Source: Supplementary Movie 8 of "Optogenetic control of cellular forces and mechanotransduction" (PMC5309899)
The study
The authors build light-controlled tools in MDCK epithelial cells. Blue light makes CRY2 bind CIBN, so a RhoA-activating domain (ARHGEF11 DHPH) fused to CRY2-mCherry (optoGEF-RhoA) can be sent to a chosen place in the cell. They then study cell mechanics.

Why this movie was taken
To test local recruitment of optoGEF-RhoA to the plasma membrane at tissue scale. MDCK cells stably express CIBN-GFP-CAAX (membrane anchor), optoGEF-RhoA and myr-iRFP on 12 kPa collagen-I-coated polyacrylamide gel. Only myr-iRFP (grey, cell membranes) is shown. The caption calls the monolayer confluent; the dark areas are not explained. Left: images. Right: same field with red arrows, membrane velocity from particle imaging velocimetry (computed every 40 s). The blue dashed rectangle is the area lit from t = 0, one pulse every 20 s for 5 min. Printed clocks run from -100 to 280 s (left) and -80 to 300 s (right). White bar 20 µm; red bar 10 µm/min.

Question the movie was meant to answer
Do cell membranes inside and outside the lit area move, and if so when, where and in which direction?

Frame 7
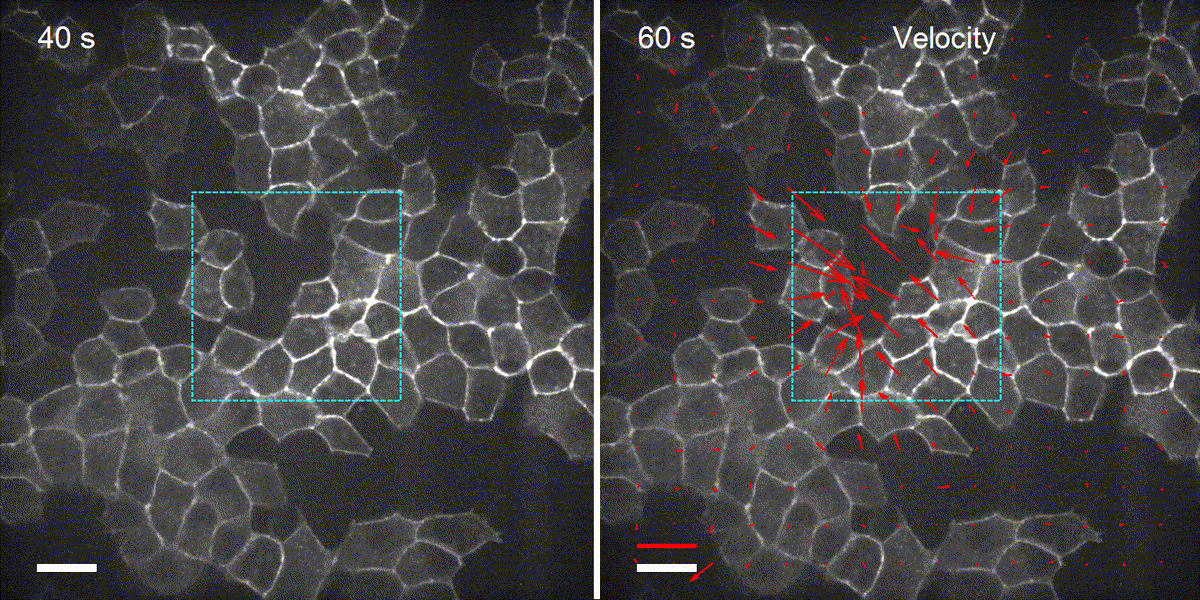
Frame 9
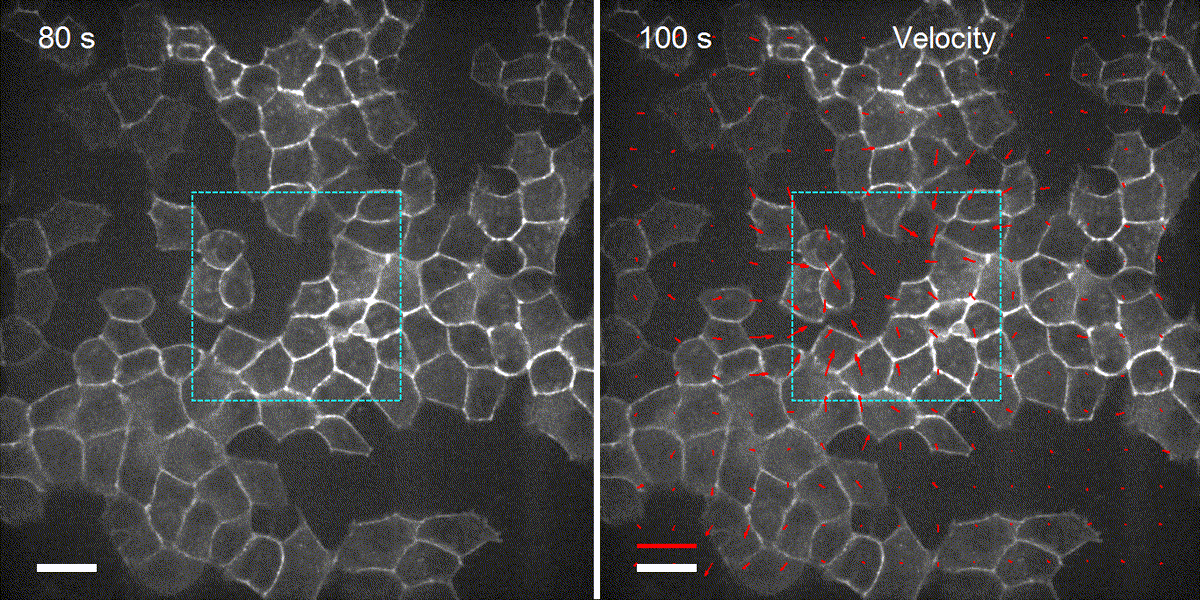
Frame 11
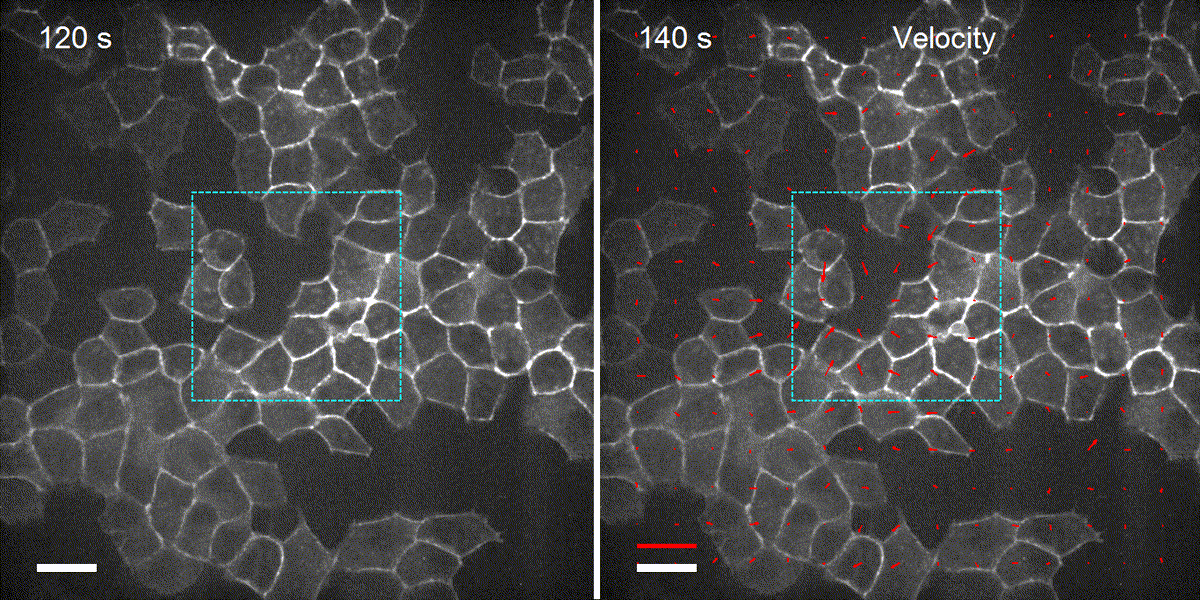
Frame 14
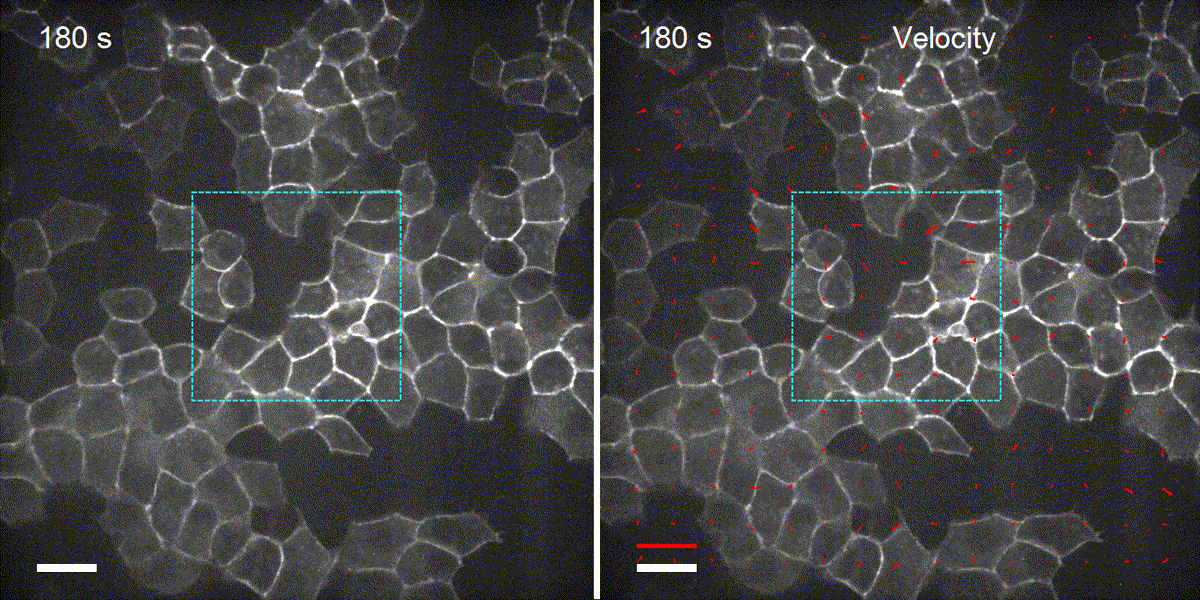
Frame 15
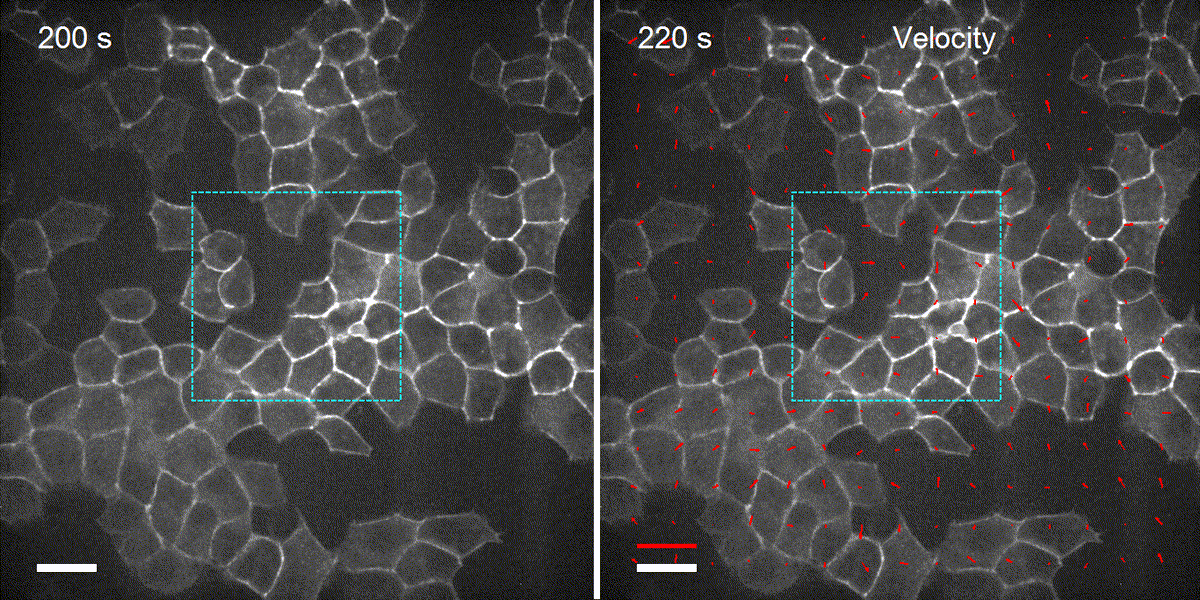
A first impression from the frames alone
Equally lit cluster cells respond unequally: the upper and right-hand cells round up while the left-hand cell stays angular and is indented by both. Seen: before light the cluster contacts are nearly straight or only gently curved. After light the upper cell becomes round and bulges into the cells below. The right-hand cell becomes oval and its contact bows into the left-hand cell, which keeps an angular outer edge. The shapes persist to the end. Established: a curved contact implies a pressure difference across it when tension is roughly uniform. Inference: the cells form a stable order of effective pressure or cortical tension (upper and right above left) under the same light. Differences in optoGEF-RhoA or CIBN level, cell height, adhesion to the gel or exposure at the patch edge could each cause this. A uniform contraction would shrink the cluster without sorting the cells by shape.

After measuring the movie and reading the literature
Lit neighbour cells change shape unequally
In one small group of kidney epithelial cells, switching on contraction with blue light made two cells rounder and bowed their borders into a third that kept its corners; the third cell was partly outside the light, the cause was not tested, and the authors already acknowledge unequal responses of lit cells.

What cannot be tested comes first. No optoGEF, CIBN, height, adhesion or myosin signal exists for these cells, there is one cluster, and no other movie has a membrane marker with local RhoA recruitment. The cause is therefore untested.

What is seen is real. The group is unchanged before light. From frame 6-7 the upper cell rounds and the right-hand cell becomes more oval, while the left-hand cell keeps its corners to the end. Both measured borders with the left cell (2 of 2) bow into it: upper/left from flat to a radius of about 8 µm, right/left from about 18 to 7.5 µm; its free edges do not round. With identical tracing and a parabola fit, none of 32 other borders, 21 lit and 11 unlit, changed by as much as 0.077 /µm, against 0.135 and 0.099 here. A circle fit separates less well: 8 of those 32 reach 0.077, because it is unstable on nearly straight borders.

Several measurements limit the first reading. The left cell is only about 87% inside the rectangle, and 71% of its angular left edge is unlit, though its lit corner also stays sharp. It lost as much projected area as the upper cell, 10% against 9%. The right/left border was already bowed, and later shortened end to end at almost constant length, so part of its bowing may be passive; the upper/left border bowed without this. A fourth attached cell overlaps the upper one after light. Two of nine fully lit sheet cells also became less elongated.

The likeliest reading, at about 0.6, is that the upper and right cells gained more effective pressure or tension than the left, with partial exposure contributing. Cells elsewhere make this plausible: recruitment is uneven among lit cells in Movie 1 and in the lit cluster of Movie 3. Neither shows the rounding (0 of 2).

The source shows this field as Fig. 4a,b but zooms elsewhere and averages velocities over 48 experiments. In peer review the authors accept that lit cells respond unequally, and plot gains that do not depend on baseline traction; this counts against light simply amplifying an existing order. The border mechanics is known from worm embryos, where it was tested (PMC3254656); optogenetic doublets instead deformed symmetrically (PMC10511242). What remains new is one instance of known heterogeneity.

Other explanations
1) Unequal exposure as the main cause (~0.18). For: L's left corner and 71% of its left edge are unlit. Against: L is ~87% lit and its lower-right corner, inside, also stays sharp; both bowed borders are inside the patch.
2) Passive bowing as contact ends come together (~0.1). For: L/R chord falls ~10% at nearly constant length. Against: U/L bows with no chord loss (6.7 to 6.9 µm) and gains length (6.7 to 7.2); U rounds as a whole.
3) Tilt, overlap or out-of-plane rounding (~0.1). For: second faint edge and wider U/UL border; pale fringes on other retracting lit cells. Against: U/L and L/R got no wider, 1.34 to 0.96 and 1.24 to 1.09 µm. One plane cannot exclude it.
4) Focus, drift, display or tracing artefact (~0.02). For: circle fits give some large changes in controls. Against: 0 of 32 controls by parabola fit, drift <=0.17 px at right, sharpness stable, change visible by eye.

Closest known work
PMC5309899 (source, opened): nearest for the unequal response of lit cells, as traction, tension and in peer review. Differs: no border bowing or shape order described.
PMC3254656 (opened, passages): nearest for the mechanics. In two-cell C. elegans embryos higher actomyosin cortical tension and pressure in one cell bows the contact into the other. Differs: embryo, no optogenetics, cause tested.
PMC10511242 (opened, passages): optogenetic RhoA in epithelial doublets on H-patterns; shape deformation highly symmetric despite asymmetric activation. Differs: patterned pairs, outer-edge curvature.
PMC4055627 (CellFIT) and PMC9989885: abstracts only, not opened; force inference from curved edges; cell size and actin architecture set optogenetic force.
Left as new: only the instance, that borders in one MDCK cluster bow within about 2 min of acute RhoA recruitment.

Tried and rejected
Watershed areas leaked for R, L and several edge cells; the cluster was outlined by path tracing instead, and R in frames 16-19 dropped. Sheet controls in checks used a different tracing from the cluster; redone with the same tracing in a check. Circle fits rejected for nearly straight controls, with the unfavourable counts reported. U/R curvature too noisy. Movie 1 block analysis (r = 0.14) mixes cells and was not used. My earlier statement that drift was not resolved was wrong; it is measured in checks. Rejected: 'equally lit', 'three-cell cluster', and the idea that L failed to shrink. A check was an empty test; a check failed.

